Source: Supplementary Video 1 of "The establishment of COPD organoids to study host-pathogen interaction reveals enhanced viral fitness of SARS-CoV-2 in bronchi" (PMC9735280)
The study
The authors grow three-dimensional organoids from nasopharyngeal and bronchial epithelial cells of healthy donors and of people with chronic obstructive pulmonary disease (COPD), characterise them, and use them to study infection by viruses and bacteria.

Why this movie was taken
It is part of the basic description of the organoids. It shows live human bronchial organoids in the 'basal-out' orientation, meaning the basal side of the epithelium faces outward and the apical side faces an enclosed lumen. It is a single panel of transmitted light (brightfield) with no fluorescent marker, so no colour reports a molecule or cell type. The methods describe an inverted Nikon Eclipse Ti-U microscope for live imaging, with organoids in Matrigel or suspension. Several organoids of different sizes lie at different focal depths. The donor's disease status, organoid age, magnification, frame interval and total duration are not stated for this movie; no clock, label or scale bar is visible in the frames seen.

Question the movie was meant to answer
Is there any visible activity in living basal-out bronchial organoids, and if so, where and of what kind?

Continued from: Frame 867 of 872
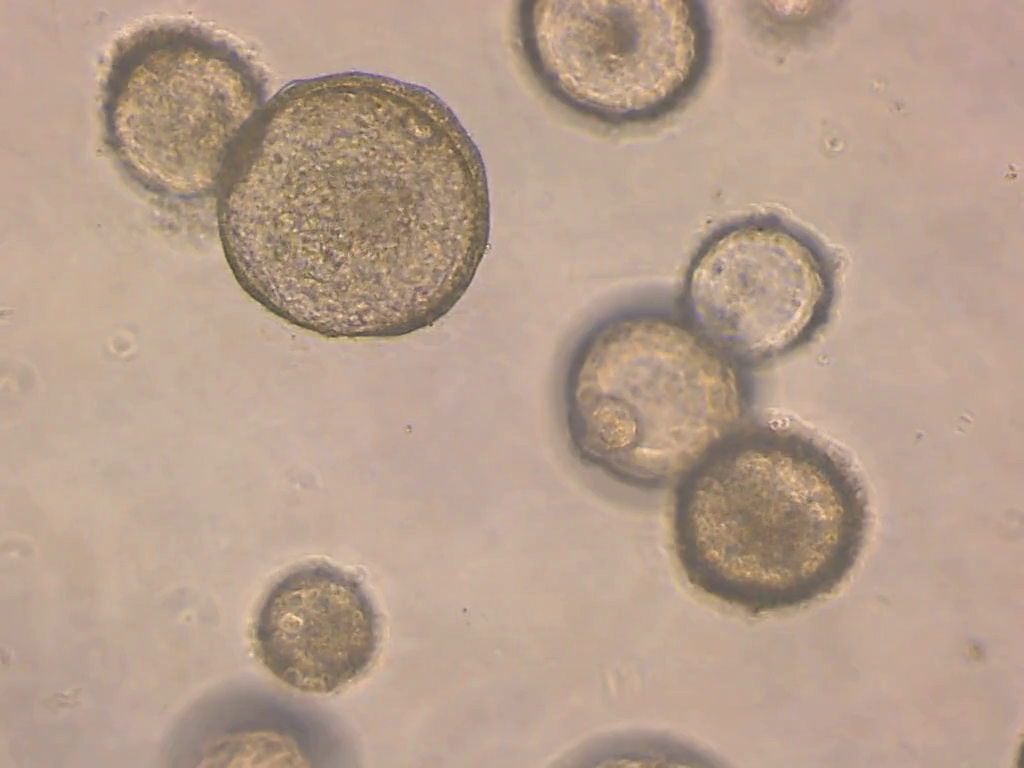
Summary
Bronchial epithelial cells form closed spheres whose apical surface faces a sealed lumen. In airway epithelium generally, secretory cells supply mucus and multiciliated cells move it; here there is no exit, so driven fluid must recirculate. In the largest organoid, luminal grains, probably mucus and shed cell debris, glide along steady paths from frame 1 to 867 without a visible stop. At first most turn counterclockwise as viewed: away from the attached neighbour along the lower lumen, up the far side, and back across the top and down the neighbour's side. They cover only about 5% of the organoid's diameter per 100 frames, so the swirl makes well under one full turn. From about frame 187, grains increasingly cross in the opposite direction on the neighbour's side and across the top, and by the end they slightly outnumber the others there, while the rising far-side stream stays strong. A darker zone travels with the swirl until about frame 269, holds its place and becomes smoother until about frame 620, then shifts toward the centre. The wall and its inclusion hold still throughout. The darkest organoid of the touching three shows a slower but directed drift; the others show no clear flow. Real durations are unknown.

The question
The movie answers largely. Activity is clearly present inside the lumen of the largest organoid, and it is directed flow, while the basal outline, wall inclusion and attached neighbour stay in place. This is sustained internal circulation, not rotation of the sphere, and no wall contraction is evident. By contrast, in the paper's movie of apical-out organoids, whose cilia face outward, the wall itself turns. The darkest organoid of the three also moves its contents in a preferred direction, more weakly. Ciliary beating on the enclosed apical surface is the likeliest drive: the authors describe this movie as functional cilia and swirling mucus, their cross-sectional movie marks cilia at the lumen edge, and other airway organoids lose their mucus swirl when cilia are defective (PMC8647008). Here, though, no cilia are resolved and no beat can be measured. Speed in real units and the cell types involved remain unanswered, and stillness elsewhere does not show that cilia are absent.

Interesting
First, grains cross in opposite directions in the same part of the largest lumen, increasingly so with time. The crossing is clear; that the streams lie at different depths is likely but not shown. The near and far walls may drive flow in different directions, since in flat bronchial cultures cilia form separate domains of circular beat alignment (PMC5799192). Fast particle tracking at several depths, followed by mapping of beat direction, would test this.

Second, the smooth zone moves in two spells separated by a long pause. I am fairly sure of the shifts but unsure of the cause: a loose mucus mass may be carried, or the slow axis of the swirl may migrate. Its travel argues against a fixed epithelial thickening. Mucin staining combined with bead tracking would help.

Third, organoids sharing one field differ greatly in motion, and a compact round body stays fixed inside one of the still ones from frame 1 to 867. They may differ in multiciliated cell number, mucus stiffness or tracer debris; the body could be an attached cell cluster, an infolding or a smaller organoid overlapping in depth. Bead injection, counts of FOXJ1-positive cells and confocal sections would separate these.

